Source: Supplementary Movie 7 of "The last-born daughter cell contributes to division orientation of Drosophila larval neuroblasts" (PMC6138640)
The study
Neuroblasts, the stem cells of the fly larval brain, divide repeatedly, each time producing a smaller daughter called a ganglion mother cell (GMC). The authors film whole cultured brains from early third-instar larvae, destroy chosen cells with a two-photon laser, and measure the orientation of divisions.

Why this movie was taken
It is an example from the experiment in which the last-born GMC is ablated; in control movies another cell touching the neuroblast is ablated instead. The neuroblast expresses PH::GFP, a plasma membrane marker driven by Worniu-GAL4 (shown in grey). A red lightning symbol marks the ablation, and arrows added by the authors mark division axes. Single panel, confocal; stacks were acquired every 210 s according to the methods, but whether the frames are single slices or projections is not stated. Clock in hh:mm:ss, from 00:00:00 to 01:13:42. Scale bar 5 µm.

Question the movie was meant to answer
How do the division axes before and after ablation of the last-born GMC compare?

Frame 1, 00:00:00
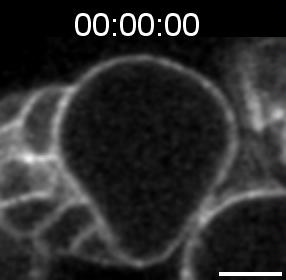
The neuroblast is a polarised stem cell: in this lineage, apical Par-complex proteins orient the spindle and send fate determinants to the basal side. An unequal cleavage then regenerates a large neuroblast and buds off a small GMC, which normally divides once more into neurons or glia. Successive divisions keep a similar axis, so daughters tend to gather on one side. This movie asks whether the newest daughter, still touching its mother, supplies the positional cue; destroying it before the next division tests that.

PH::GFP binds plasma-membrane phosphoinositides, so it outlines cells but reports neither polarity nor the spindle. The central neuroblast, roughly 14 by 17 µm, is pear-shaped, with a broad, rounded dome tapering to a narrow pole beside a cluster of small cells. These are probably its GMCs and their progeny, labelled by inherited GFP or lingering GAL4 activity; which was born last cannot be read from this frame. Part of another large cell, probably a neighbouring neuroblast, presses against the opposite flank.

No cleavage furrow or ablation mark is present yet. The taper fits a neuroblast elongating in early anaphase, with the future GMC at the narrow end, but packing by neighbours could also mould it. A furrow would decide between these.

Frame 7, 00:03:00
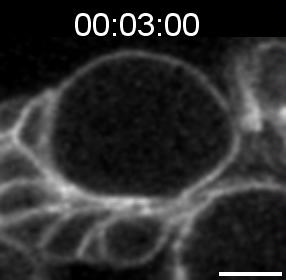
The neuroblast has divided unequally: the narrow pole has been cut off as a new GMC about 4-5 µm across, while the neuroblast keeps the broad dome. The GMC sits exactly where the taper ended, so the pear shape was mainly anaphase elongation rather than packing by neighbours. The authors' arrow, from dome to narrow pole, marks this axis, the reference for the next division.

Ingression fell between time points, but in fly neuroblasts actomyosin typically contracts in a ring displaced basally by spindle and cortical cues, making the daughters unequal. The neuroblast has since recoiled into a rounder, flattened cell, roughly 15 by 11 µm, and older small cells now lie beneath it beside the newcomer. PH::GFP is bright along the new interface, probably because closely apposed and folded membranes overlap there; it cannot show whether abscission is complete.

The last-born GMC is now identifiable, and no ablation mark has appeared.

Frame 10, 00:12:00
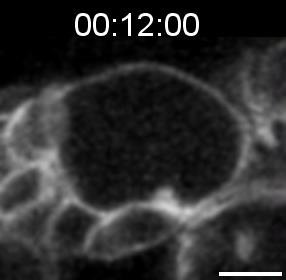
The new GMC is settling against its mother after cytokinesis. It changes from a round cell into a lens about 7 by 4 µm, mostly within the first three minutes, and its convex top then pushes into the neuroblast's base. Relaxation of the stiff mitotic cortex and renewed adhesion probably drive this; nine minutes is too short for much growth, so some of the larger outline may come from a shifted focal plane.

PH::GFP-rich membrane accumulates at one edge of the shared interface, first as a thick band, then as a ragged patch, and finally as a compact knob jutting about 1.5 µm into the neuroblast. These are probably plasma membrane extensions of the young mother-GMC contact: the authors' companion movie of an undisturbed neuroblast shows similar ragged extensions on the interface after division, and other larval neuroblasts have broad, filopodia-bearing contacts with their progeny (PMC8174105). Membrane round the midbody could contribute, and the marker cannot say which cell supplies the fold. In either case, the membranes here keep remodelling after the furrow has closed.

The neuroblast stays large and smoothly rounded, consistent with interphase. No ablation mark has appeared, so this remodelling is probably normal.

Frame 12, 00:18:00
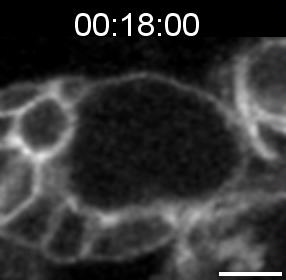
The last-born GMC keeps its place against the neuroblast's base, so any positional cue it provides by contact could still act. It remains a lens about 7 by 3.5 µm, wedged beside the older small cells. The PH::GFP-rich knob at its edge first broadens into a diffuse mound reaching about 2.5 µm into the neuroblast, then is gone three minutes later, leaving smaller bright spots at both ends of the interface.

Neighbouring cells on both flanks come into sharp outline while the neuroblast's edges blur, so the optical plane has probably shifted and the membrane extension may simply lie outside it. Real retraction is less likely this early, because similar extensions in the companion movie of an undisturbed neuroblast persist through most of interphase, for well over an hour. For the same reason of a changed plane, the neuroblast's slightly smaller profile and the flatter interface are not good evidence of shrinkage or lost tension.

The neuroblast shows no elongation or furrow, consistent with continuing interphase. No ablation mark has appeared, so these remain pre-ablation changes.

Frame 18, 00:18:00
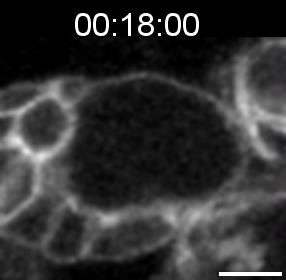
The cells have not visibly changed: the clock stays at 00:18:00, and the authors' lightning mark flashes over an unchanged image. Its tip lands in the lens-shaped cell under the neuroblast's base, confirming the last-born GMC as the target. That GMC still has an intact outline and broad contact with its mother, so this view serves as the pre-ablation state, and no damage can be judged yet.

The timing matters. The GMC has touched the neuroblast for about 15 minutes since cleavage, while the neuroblast shows no sign of its next mitosis. In larval neuroblasts, cortical Par polarity largely disperses in interphase, but one centrosome usually stays anchored apically. Axis memory could therefore lie in that centrosome, in the GMC contact, or in both. Killing the GMC now should test whether its continued presence is needed, although any signal it has already delivered could persist.

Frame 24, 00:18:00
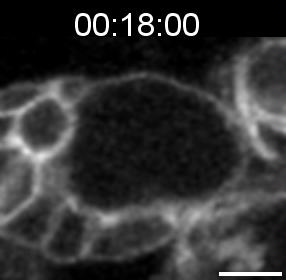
The cells have not changed: the clock still reads 00:18:00, and the last-born GMC keeps its intact outline and full contact with the neuroblast's base. The authors' ablation mark flashes once more over the same held image, so it should be read as emphasis on the target, not as a second laser pulse or as a cell that survived one.

No response to ablation can therefore be judged yet. The next time point should show whether the damage stays within the GMC. Membrane rupture, blebbing or collapse confined to that cell, with the neuroblast's cortex and the older small cells beside it left intact, would make a later change of division axis easier to attribute to loss of the GMC than to injury of the stem cell itself.

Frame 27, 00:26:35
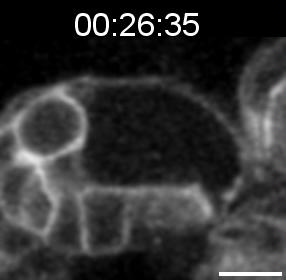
The last-born GMC now appears to be wrecked, while its mother survives. Where it had a clear interior and a closed outline, there is a hazy mass of PH::GFP about 6 µm wide, with no sharp membrane on its outer side. The older small cell beside it keeps crisp walls, so defocus alone is unlikely. The laser has probably ruptured the GMC's plasma membrane, leaving collapsed membrane fragments, although an obliquely cut membrane could add to the haze. The rupture itself fell within the 8.5-minute gap.

The neuroblast keeps a largely continuous outline and shows no blebbing or furrow, so injury seems largely confined to the target. Its base is now flat, and its profile about 2 µm shallower; collapse of the GMC may have changed the contact, but neighbouring cells also changed, so a shifted plane could explain this, and the larger round cell on its flank. Remnants still touch the neuroblast, so the contact is damaged rather than cleared.

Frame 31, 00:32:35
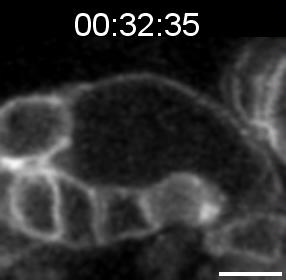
The ablated GMC is becoming a rounded corpse that stays lodged in its mother's base. Within three minutes the flat, hazy mass draws up into a dome, then into a ball about 5-6 µm across that indents the neuroblast by roughly 1 µm. PH::GFP fills it rather than tracing a rim, as if the probe has come off the membrane. Wounded cells can lose phosphoinositides after calcium influx, though internal membrane debris would look similar. A compact bright clump forms at its outer edge. It could be the corpse's condensed membrane or crumpled mother-GMC interface; in the authors' companion ablation movie, interface membrane gathers into such a blob within 40 s, and before ablation this interface bore its own PH::GFP-rich fold. The remnant holds together, so my earlier "collapsed membrane fragments" overstated its disintegration.

The older small cells keep clear walls, which supports damage confined to the target. The neuroblast shows no bleb or furrow. Its far flank now reaches about 3 µm further past the corpse; it may be spreading, but neighbours shift too, so a changed plane is equally possible. The GMC is physically still in contact, so the test removes a living neighbour's signalling more surely than its bulk.

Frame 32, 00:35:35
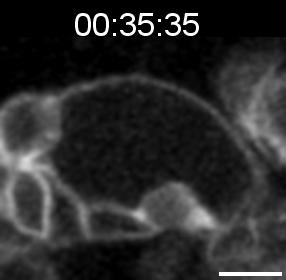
The dead GMC is condensing into a corpse and remains embedded in its mother's base. Its rounded body is now about 4 µm across and still filled with PH::GFP. The bright clump beside it has widened into a wedge pointing along the neuroblast's base, and a smaller bright spot marks its contact with the older small cell. These are probably shed or crumpled membranes gathering at the corpse's edges. Engulfment, usually by cortex glia in this tissue, would look different, but glia are unlabelled here, so its start cannot be excluded.

The neuroblast looks rounder and deeper. Its base bulges about 1-2 µm further on either side of the corpse, the adjoining small cell is flatter, and the far flank has drawn back about 2 µm, so the spreading I suggested earlier was not sustained. The mother may be filling space given up by the shrinking GMC, though a shifted plane could contribute. Its smooth, unbroken cortex, without a furrow, argues against collateral injury.

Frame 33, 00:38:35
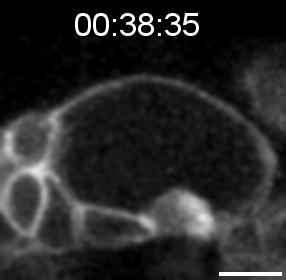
PH::GFP-rich membrane is building up over the dead GMC, which stays in its mother's base. The bright wedge beside the corpse has rounded up against it and its brightest part has more than doubled in area, from about 1.6 to 4.4 µm², so body and clump now form one mass about 5 µm across, brightest in the half away from the older small cells. Crumpled membrane may be collapsing onto the remnant, or the neuroblast's own membrane extensions may be folding at the contact, as they do at this site in intact neuroblasts; two bodies overlapping in the optical plane would look similar. The remnant still indents the neuroblast, with no sign of clearance.

The neuroblast remains intact and shows no furrow or mitotic rounding, consistent with interphase. Its far flank again reaches 1-2 µm further out, with a blunt corner, while the neighbour there fades from focus. Because this flank has advanced, retreated and advanced again, tissue drift or a changing plane explains it better than steady spreading, and this weakens my idea that the mother was filling space left by the GMC. The broad profile, roughly crosswise to the first division axis, does not predict the next one.

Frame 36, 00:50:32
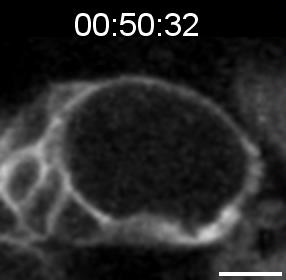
The neuroblast is rounding, probably as it enters mitosis, while the corpse is pressed thin beneath it. Its profile goes from about 17 by 11 µm to 15 by 12 µm, mostly in the last six minutes. The angular borders it kept with the small cells now bow outward, as expected of a stiffening, pressurised mitotic cortex. A shifted plane may contribute, and PH::GFP cannot show chromosomes or spindle; no furrow is visible.

The single mass at the base resolves into two parts: a low, dim mound, probably the dead GMC, and a very bright, ragged heap that juts about 2 µm into the neuroblast. The heap resembles the membrane extensions that intact neuroblasts carry on their GMC interface, including the fold seen here before ablation, so it is probably crumpled interface membrane rather than corpse, though the two cannot be separated by this marker. A further bright spot appears on the neuroblast's far flank while the heap is still at the base. By 00:50:32 the heap has given way to a bright strip curving up that flank. The separate spot and the scalloped border above the strip suggest the neuroblast's own folded membrane more than displaced debris.

The mother's base bulges down between mound and strip, so she now does seem to take up some of the corpse's space. The remnant has not been cleared, and the next axis cannot yet be read.

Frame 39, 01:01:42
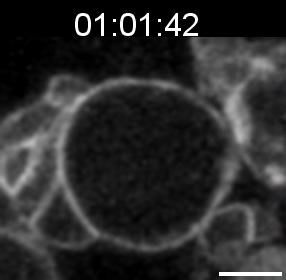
The neuroblast has become almost spherical, about 13.5 µm across both ways, which strengthens the case that it has entered mitosis. Most of the change comes in the last five minutes, when its base swells into a smooth convex curve and the flank loses its corner. Actomyosin tension and internal pressure typically drive such rounding, and about an hour since the last cleavage fits a larval neuroblast cycle. Without a spindle marker, the exact stage is unknown.

The bright strip breaks into clumps on the base and far flank, and all of them are gone by 01:01:42, leaving a smooth border, thickened on the flank. This fits the neuroblast's own membrane folds opening as it rounds: in the companion movie of an undisturbed neuroblast, extensions on the GMC interface vanish just as completely during rounding, within one 3.5-minute step in its second cycle. Debris moving out of view remains possible.

The dim mound of the GMC corpse is still wedged under the base at 00:56:31 and absent five minutes later. The rounding mother may have pushed it aside, or it may have been cleared, but newly visible neighbours, including a small cell against the lower far flank, indicate a shifted plane that could simply miss it.

No elongation or furrow reveals the next axis yet.

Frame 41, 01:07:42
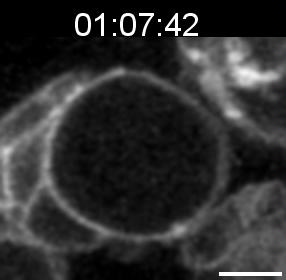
The neuroblast holds its rounded shape for another six minutes without elongating, consistent with a cell still in mitosis before anaphase. It is most evenly rounded at 01:04:42, and its profile remains about 14 by 13 µm. At this stage the spindle is normally assembled and aligned with cortical polarity, so the next axis may already be set inside a cell whose outline does not reveal it.

By 01:07:42 the flank facing the large neighbour flattens slightly between two blunt corners. Early shape change, pressure from that neighbour or a different plane could cause this; it is too weak to define an axis. A compact PH::GFP spot also appears on the basal border, away from the older small cells. It could be corpse debris or folded membrane, and a faint haze below the base leaves the corpse's clearance uncertain.

The far-flank border stays broad but dim after the clumps have gone, so its thickening probably reflects obliquely cut membrane rather than debris.

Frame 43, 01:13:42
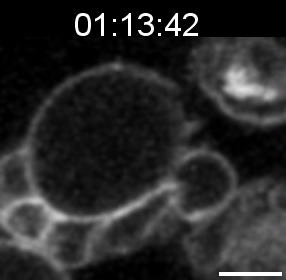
The neuroblast has completed its next unequal cleavage, on an axis clearly turned from the first. At 01:10:42 it elongates to about 16 by 12.5 µm, probably in anaphase, and its long axis already lies about 55° from the first division axis; three minutes later it is a rounded cell about 12 µm across with a round GMC of about 5 µm. This confirms that it was in mitosis, about 70 minutes after its previous cleavage, so size asymmetry and cytokinesis survived the ablation. The blurred daughter interface cannot show whether the bridge is closed.

The earlier GMC formed at the base beside the older small cells; this one leaves from the far flank, away from most of them, roughly 70° round in the image plane. The bright basal spot of 01:07:42 lay between the old and new poles, nearly 40° short of the new one, so it did not mark that pole, although it may be the spot now on the GMC's edge.

Such a shift fits the idea that the living last-born GMC helps maintain the axis. Rotation does not easily explain it all: when the long axis first showed, the small cells had shifted only about 15° round the neuroblast, in the same sense; they shift further as the cell cleaves. Tilt in depth or normal variability could contribute. Large turns are not unique to GMC loss: in a companion control, chosen as a highly misaligned example after another cell was ablated, the arrows differ by about 108°. One cell therefore cannot assign the cause.

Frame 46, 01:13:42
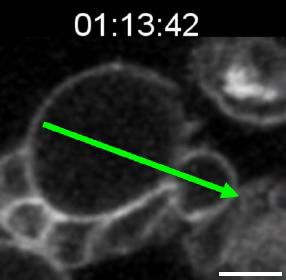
The cells have not changed: the clock stays at 01:13:42, and the authors have drawn their axis arrow over the same image. It runs from the neuroblast through the centre of the new GMC, within a few degrees of the line joining the two cells. Compared with the first arrow it is turned by about 70° in the image plane, which supports my reading that the division axis turned after the last-born GMC was ablated.

The neuroblast still made a large and a small daughter, so what changed is where the axis points, not its ability to divide unequally. Polarity and spindle were probably still coupled but built along a new direction, with the apical pole now on the flank opposite this GMC; no Par or spindle marker shows this directly. If a retained apical centrosome carries axis memory, it was probably not enough on its own here, unless the cell or tissue rotated.

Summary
A larval neuroblast keeps renewing itself by polarising, elongating and cutting off a small GMC at its basal pole; successive divisions normally keep a similar axis. Here the neuroblast elongated (00:00:00) and by 00:03:00 had budded a GMC beside older small cells. This GMC flattened into a lens against its mother, with PH::GFP-rich membrane remodelling at the contact until about 00:18:00, when it was targeted.

By 00:26:35 it had lost its clear outline. It then rounded into a PH::GFP-filled corpse that indented the neuroblast (00:32:35), gathered a bright cap of folded membrane (00:38:35-00:44:35), and was flattened to a dim mound as the neuroblast began rounding (00:50:32-00:56:31). It was no longer seen at the base by 01:01:42, either cleared, displaced or out of plane.

The neuroblast kept its outline throughout, became nearly spherical by 01:01:42, elongated at 01:10:42, and had cleaved unequally by 01:13:42, about 70 minutes after the first division. Growth of a new cortical axis was not visible; only membranes were labelled.

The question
The axes differ clearly: the first GMC formed at the base (00:00:00-00:03:00), whereas the second left from the far flank (01:10:42-01:13:42). The authors' arrows differ by about 70° in the image plane, and the turn was already about 55° when the cell elongated. The movie answers the comparison clearly for this cell, but does not show why. The turn fits a role for the living last-born GMC in maintaining the axis. The older small cells had shifted only about 15° round the neuroblast when the new long axis appeared, which argues against gross in-plane tissue rotation as the whole cause, but the neuroblast could have turned within its surroundings, and tilt in depth is unmeasured. The companion examples overlap: arrows differ by about 37° in another GMC ablation, and by about 4° and 108° in two controls where another cell was ablated. This movie and the 108° control were chosen as highly misaligned cases, so only measurements from many cells can assign the cause.

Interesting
First, a PH::GFP-rich knob pushed into the neuroblast from the edge of the new interface (00:12:00) and later disappeared from view. It was probably one of the plasma membrane extensions that undisturbed neuroblasts carry at their GMC contact, as a companion movie shows; this is fairly confident, but which cell makes it is not. Labelling mother and GMC membranes differently, in full stacks, would tell, and a midbody marker would test any midbody contribution.

Second, the corpse stayed in contact for about 30 minutes (00:26:35-00:56:31). Slow clearance would mean that loss of living signals matters more than loss of bulk; equally, debris could itself influence the axis. Persistence is fairly certain, its effect speculative. A glial label, blocking engulfment with *draper* mutants, and comparing corpse position with the next axis would test this.

Third, bright ragged membrane returned over the corpse (00:38:35-00:44:35), spread along the far flank (00:50:32-00:56:31), and was gone when the neuroblast became spherical (01:01:42). The undisturbed companion cell also loses its interface extensions on rounding, so much of it was probably folded neuroblast membrane rather than debris, and the folds may outlast the living GMC; confidence is moderate. Imaging Cindr::GFP, which marks these extensions in a companion movie, through an ablation would test this.

